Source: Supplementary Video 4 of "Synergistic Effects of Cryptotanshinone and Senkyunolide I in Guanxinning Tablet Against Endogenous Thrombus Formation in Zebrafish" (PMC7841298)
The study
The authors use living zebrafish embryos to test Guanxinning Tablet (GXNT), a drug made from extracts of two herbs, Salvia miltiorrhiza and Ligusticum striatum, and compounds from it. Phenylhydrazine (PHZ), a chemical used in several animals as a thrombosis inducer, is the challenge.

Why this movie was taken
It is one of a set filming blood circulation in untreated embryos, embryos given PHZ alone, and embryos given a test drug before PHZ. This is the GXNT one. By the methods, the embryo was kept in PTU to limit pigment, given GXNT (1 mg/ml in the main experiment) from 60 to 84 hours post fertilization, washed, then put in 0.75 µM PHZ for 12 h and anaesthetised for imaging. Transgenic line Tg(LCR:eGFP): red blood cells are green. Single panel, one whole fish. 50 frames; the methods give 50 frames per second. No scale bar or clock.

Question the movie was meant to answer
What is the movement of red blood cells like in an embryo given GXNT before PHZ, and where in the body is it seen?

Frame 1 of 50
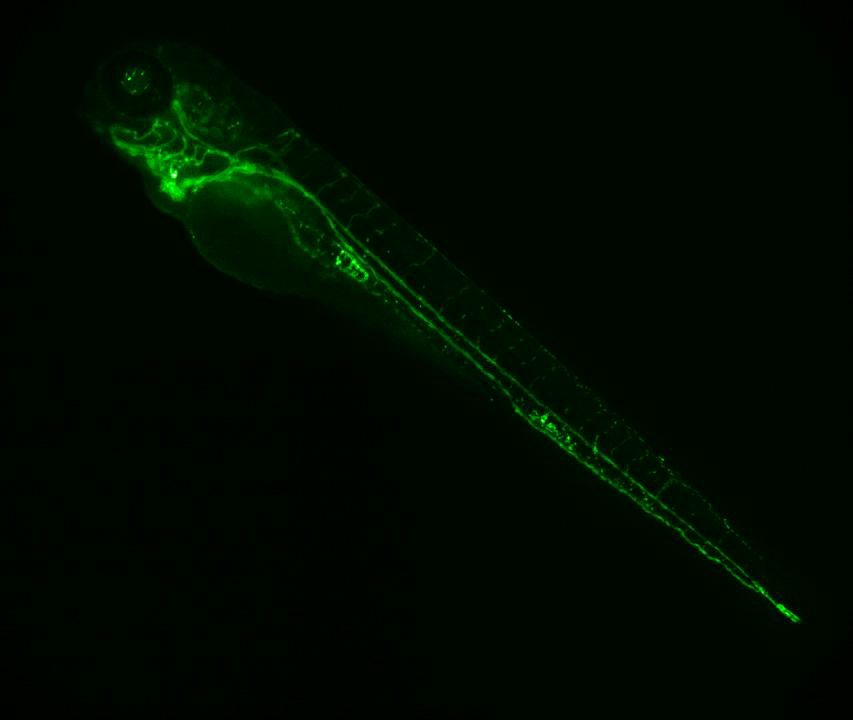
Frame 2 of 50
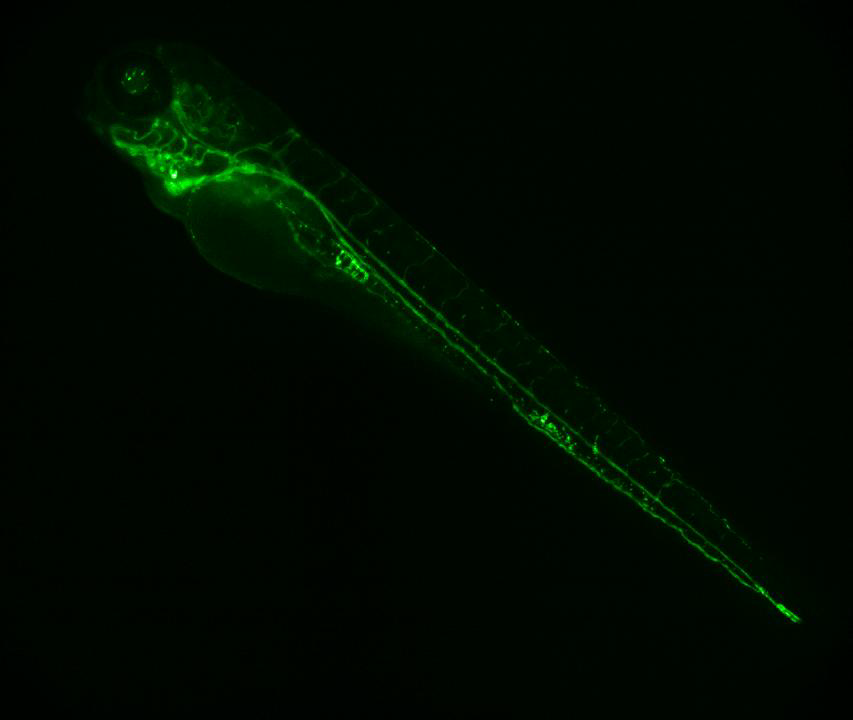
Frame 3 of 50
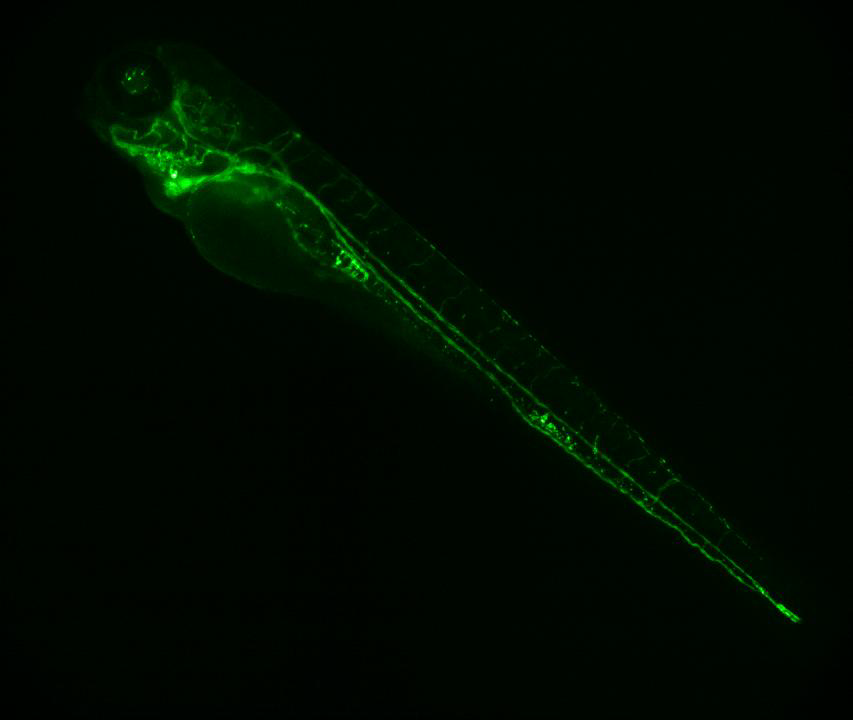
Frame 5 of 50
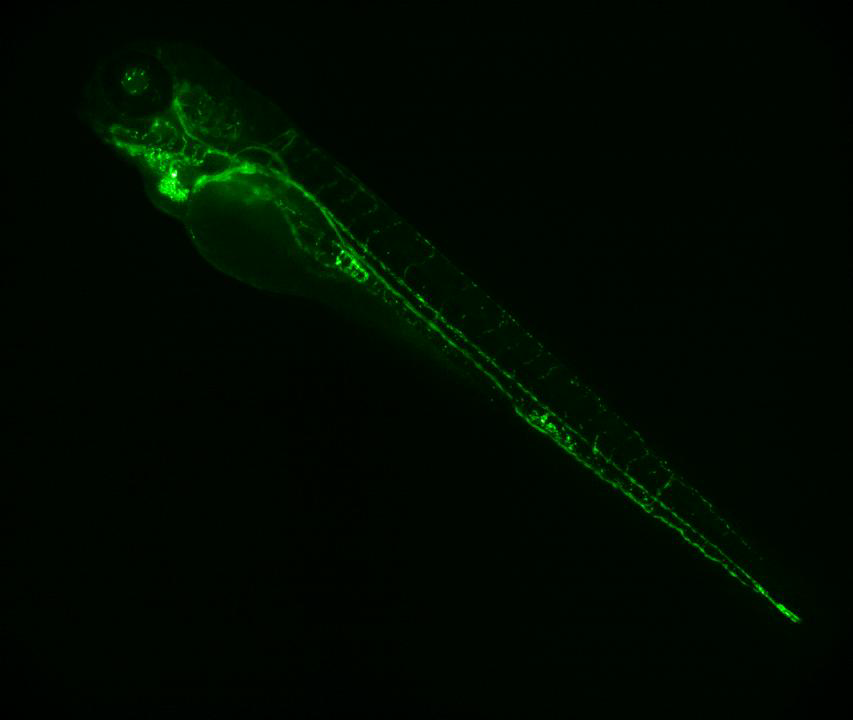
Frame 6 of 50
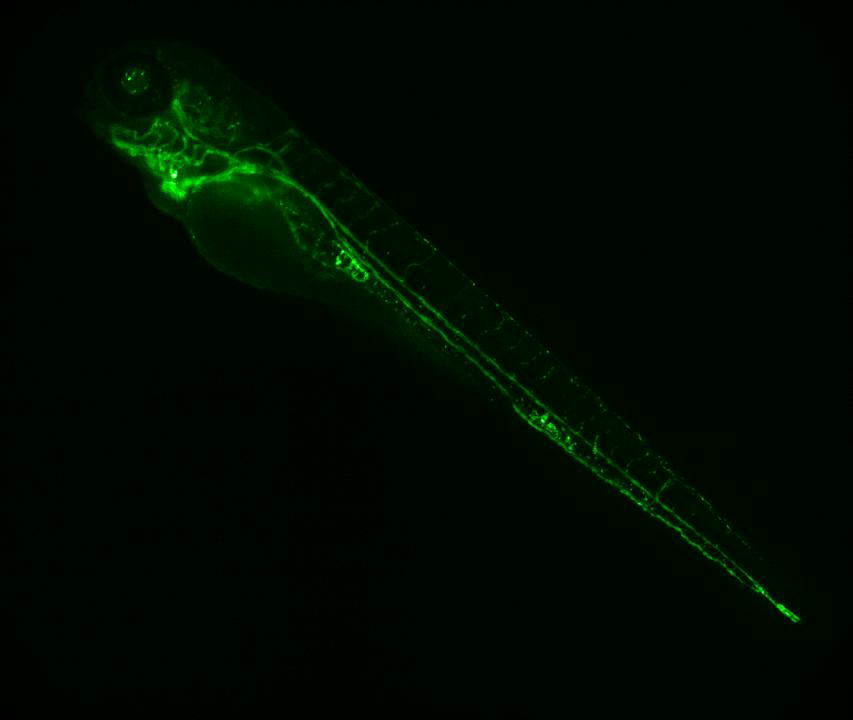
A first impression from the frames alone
Red cells complete the whole circuit, from heart to tail and back, in a fish that received PHZ after GXNT. Seen: the heart stays packed with red cells and empties every beat. The aorta carries cells tailward in pulses, cells turn just ahead of the tail tip, and the main vein returns them headward steadily, with no loss of filling by frame 50. Known: PHZ damages red cell membranes and, in larvae, is used to pool cells in the tail and deplete the heart. Inference: heart filling and tail flow are both preserved here, as expected if GXNT limits PHZ thrombosis. One fish cannot exclude weak exposure or natural variation, and GXNT might act on red cells, clotting or vessel tone.

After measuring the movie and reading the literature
Herbal-drug fish keeps flow but retains stuck cells
One zebrafish larva given the herbal tablet before phenylhydrazine still moves red cells tailward and back, as its authors report for groups of fish, but it also holds patches of motionless red cells at roughly the sites where the fish given phenylhydrazine alone clogs.

What the movie cannot test comes first. It is one fish, with no tablet-only companion, no matched exposure and no clot marker. It can show flow, not why flow was kept.

In this zebrafish larva, given Guanxinning Tablet and then phenylhydrazine, the first reader described the motion correctly. The heart fills and dims every five frames and is as bright at the end as at the start. Red cells move tailward in 6 of 6 aortic segments, in pulses, and headward in 7 of 7 venous segments, steadily; shuffling the frames removes the signal. The streams join ahead of the tail tip. Whole-vessel filling is kept, though distal segments dim slightly. No cell was followed round: the trip takes longer than the movie.

Of the comparison fish, 3 of 3 (untreated, aspirin, two-compound) show two-way flow. The phenylhydrazine-only fish has a dim heart and no detected flow in its caudal third, although the same test still finds flow in the treated fish dimmed to 15%. A lower threshold did reveal sparse two-way flow further forward in that fish, correcting my first measurement; the contrast in moving pixels falls from 16-fold to 2.3-fold with a gentler cut.

The reader missed motionless cells. Patches at the anterior trunk, the start of the caudal vein and the tail tip do not move in 50 frames. The paper's Figure 1C marks similar sites as aggregates in the phenylhydrazine-only fish, and shows these patches, unmarked, in the treated one. The untreated fish has no caudal patch of this size. Against calling them drug damage, the aspirin fish, also exposed, has none, and the two-compound fish only small ones; two of the sites are normal blood-forming tissue. Residual stasis is therefore a lead, slightly better than even.

'Limits thrombosis' is too specific. The paper reports that the tablet, unlike aspirin, largely prevents red cell loss (Figure 2) and lowers oxidants (Figure 5), which could produce this picture without acting on clots; platelet recovery is compatible with either.

A timing caution: five frames per beat at the stated 50 frames per second means 600 beats a minute. The true rate was probably several times slower (inference), so published cells per second may be cells per 50 frames.

The main finding is the source paper's own result, and similar partial rescue after phenylhydrazine is known with other drugs. What is left is a small point: count static and moving caudal cells together, blinded, in many fish with a tablet-only group. Equal patches in tablet-only fish would refute residual stasis.

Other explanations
(a) Weak PHZ effect or natural variation in this one fish: 20%. For: n = 1 and PHZ-only fish spread in Fig 1D. Against: PHZ-like static patches. (b) Protection of red cells from oxidation and haemolysis as the main route, overlapping the best explanation: 50%. For: red cells 5.12% GXNT, 0.70% PHZ, 1.21% aspirin (Fig 2D); ROS and MDA lowered (Fig 5). Against: platelet counts also recover (Fig 2B), which this route alone need not predict. (c) PHZ neutralised or uptake changed by residual drug: 10%, no test found. (d) Static patches are normal resident erythroid cells in kidney and caudal haematopoietic tissue, or incidental trapping: 40%. For: both are blood-forming sites (established knowledge), and V1 also has anterior static signal (1109 px, gut and yolk region), V5 too (862 px). Against: V1 has no static component of 25 px or more in the caudal region (0), V4 has 3, V2 has 5. But 0 in V3 and 4 small ones in V5, both PHZ-exposed, mean static patches do not track PHZ exposure consistently. (e) Motion artefact: rejected by the shuffle test.

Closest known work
Nearest: PMC7841298, the source (opened): same result at group level. PMC7164150 (opened): PHZ in 4-day larvae gives caudal aggregation, slow discontinuous caudal flow and depleted heart; Salvia-Panax extract and aspirin partly reverse heart and caudal signs; different drug, co-treatment, dye endpoint. PMC12298986 (opened): pre-incubation then PHZ, caudal aggregation down, cardiac red cells up; different drug. PMC7237702 (opened): GXNT antithrombotic mechanism; cites Wang et al. 2016, a zebrafish thrombosis model with Guanxinning tablet, which I could not read. PMC10198549, PMC11900136 (abstracts only): same readout, heart red cells restored and caudal pooling reduced. Left as new: only the measured coexistence of full-length flow and static patches in one treated fish; partial rescue itself is known.

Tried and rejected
'No tailward flow in PHZ-only beyond the front segment': rejected, threshold artefact. Late venous loss: a 25% fall in one caudal window is offset elsewhere. Aliased direction: rejected, lags agree across segments and beat phases. Absolute brightness across fish: unusable, backgrounds 5.8-24.7. Real speeds: not attempted, frame rate and scale uncertain. First V4 heart rate (20 cycles) mixed out-of-phase regions; corrected to 10.15. Static counts in the front trunk of V1 and V5 are inflated by gut and yolk glow; only caudal counts compared. V3 being PHZ-exposed with 0 static components counts against a simple 'PHZ leaves patches' reading.

